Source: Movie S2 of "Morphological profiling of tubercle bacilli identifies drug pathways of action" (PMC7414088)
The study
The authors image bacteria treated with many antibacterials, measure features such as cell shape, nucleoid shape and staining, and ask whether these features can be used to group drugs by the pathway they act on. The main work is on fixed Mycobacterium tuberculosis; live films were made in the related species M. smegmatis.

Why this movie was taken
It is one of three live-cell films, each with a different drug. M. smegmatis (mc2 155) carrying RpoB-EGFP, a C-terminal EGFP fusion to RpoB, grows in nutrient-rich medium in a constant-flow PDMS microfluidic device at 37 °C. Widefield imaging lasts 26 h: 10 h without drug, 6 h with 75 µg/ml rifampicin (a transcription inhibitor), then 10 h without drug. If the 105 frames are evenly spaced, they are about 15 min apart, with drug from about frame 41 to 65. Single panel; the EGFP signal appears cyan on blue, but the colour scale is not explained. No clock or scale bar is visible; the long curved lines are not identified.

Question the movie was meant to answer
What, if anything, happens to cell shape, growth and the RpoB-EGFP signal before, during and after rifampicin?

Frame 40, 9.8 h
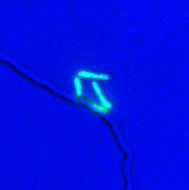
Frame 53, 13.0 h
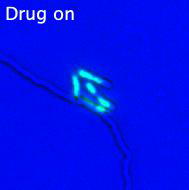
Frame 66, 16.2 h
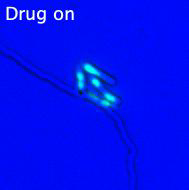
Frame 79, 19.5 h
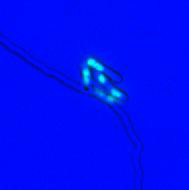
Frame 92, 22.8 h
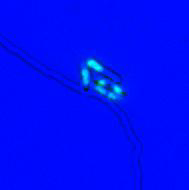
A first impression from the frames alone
Two RpoB bodies form under rifampicin, then shrink around nearly fixed centres. Seen: RpoB narrows by about 10.8 h and is in two bodies by about 11.5-11.8 h. Their centres then stay about the same distance apart while each shortens, the outer body becoming a small compact spot and the hinge body staying larger. No snap follows. Inference: this looks like in-place compaction of chromosomes already nearly segregated, rather than continuing active segregation. The unequal body sizes could reflect unequal DNA or polymerase content, or tilt.

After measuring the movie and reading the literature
Two polymerase bodies shrink in place under rifampicin
In one rifampicin-treated mycobacterium, the glowing RNA polymerase separates into two bodies that each shrink for hours while staying about the same distance apart, which fits the nucleoid contraction already reported for this drug and species.

In one of the four cells in this film, RNA polymerase parts into two bodies soon after rifampicin arrives, and each body then shrinks where it lies. A shallow mid-cell dip is visible by 10.5-10.75 h and a clear gap by 11.25-12 h. From 11.75 to 22 h the centres stay 20.1 +/- 0.5 pixels apart, with no measurable drift after frame 66. Over frames 48-80 the bodies shorten by about 40% and 35%. The outer body keeps its width and, until about frame 84, its clipped peak, so fading cannot explain this. All three cells that could be measured contract, two of them without splitting.

What this means for the chromosome is not tested: DNA, origins and septa were not imaged. The best reading is two nucleoids contracting in place in a cell whose division has stalled. Untreated cells show the same mid-cell dip before they snap, so the split lies on the normal path; the prompt snap is missing.

One check went against the first reader's contrast with 'continuing segregation'. Measured identically, one untreated cell separated its halves no faster just before division (0.29 +/- 0.09 px/h) than the treated cell did early in drug (0.36 +/- 0.06); the other was faster (2.64 +/- 0.67). Residual segregation in the first hours therefore stays open, although the inner ends retreating slightly more than the outer ends can produce the small early rise on their own. Unequal body sizes are seen, but clipping and overlap prevent any statement about DNA content.

'No snap follows' also has a limit. Between 22.0 and 22.5 h the centres come 3 pixels closer, the axis turns by about 22 degrees and dark spots appear at both ends and between the bodies. Delayed separation, buckling and passive shift cannot be told apart.

Early compaction of this kind was not seen under ethambutol or moxifloxacin, one movie each; there is no second rifampicin movie. The passages, Fig. 1 and supplement pages I read do not describe the finding; separate still images were not available.

Nucleoid contraction with a tagged RpoB under rifampicin in M. smegmatis is already in print. What is left is the fixed spacing of a pair, and its contrast with E. coli, where sisters move back together and DNA expands. It rests on one cell, so the score is low.

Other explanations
1. Segregation continues for the first 2-4 h, then stops. Early slope resembles one untreated cell and is below the other; but asymmetric end retreat alone can account for about 1 px. About 30%, and compatible with later in-place contraction. 
2. One unsegregated chromosome with two polymerase lobes. Gap stays low for about 10 h with no visible bridge, but unexcluded without DNA dye. About 15%. 
3. Bleaching or display threshold. Against: constant short axis and clipped peak to about frame 84; after frame 87 dimming does contribute. Below 5%. 
4. Tilt or focus. Focus changes and the basal cell is blurred; does not predict about 40% shortening at fixed spacing. Could add to unequal size. About 5%. 
5. General drug, light or device effect. In S1 a cell splits at frames 46-52 then bends and fades without early compaction of bodies; in S3 signal spreads. Area above 128, frames 42 to 66: 587 to 363 (rifampicin), 665 to 682 (ethambutol), 1908 to 4343 px (moxifloxacin, also more growth). Against it, but one movie each. About 10%.
Late event (frames 89-90): delayed snap, buckling after turgor loss, or passive shift; cannot be told apart.

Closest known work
Nearest: PMC6181997 (opened, passages). M. smegmatis with native C-terminal RpoB-mApple in microfluidics under 20 ug/ml rifampicin; RpoB resembles the nucleoid; in 4 of 8 cells fluorescence dimmed 'with apparent nucleoid contraction'; most cells stopped growing. Same species, reporter kind, drug and contraction. Left as new: spacing of paired bodies in one cell. 
PMC6135046 (opened, passages): 1 h rifampicin raises the share of M. tuberculosis with condensed DNA; DNA dye, no sister tracking. 
PMC12187137 (opened, passages): E. coli; rifampicin stops sister separation almost at once, spacing holds about 30 min then decreases, DNA expands. Here the bodies contract and do not re-approach up to frame 89. 
PMC4488752 (opened, passages): E. coli nucleoid contracts within 3 min of rifampicin, expands by 20-30 min. 
PMC5081680, PMC5005932 (abstracts only): starved M. smegmatis become septated and multi-nucleoided, a similar endpoint without drug.

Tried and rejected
Fading as cause of shortening (rejected, short-axis control). Repeated or spliced frames (not seen). Slower-than-untreated segregation: my first comparison used a different measure (1.3 px/h); redone with the same measure it fails for 1 of 2 untreated cells, so dropped. Dating the gap before frame 43 (clipped). Comparing body content (clipped, overlap). Basal cell as replicate: rough peaks about 10-13 px apart over frames 60-95, blurred, not used. Supplement PDF for movie stills: not there.

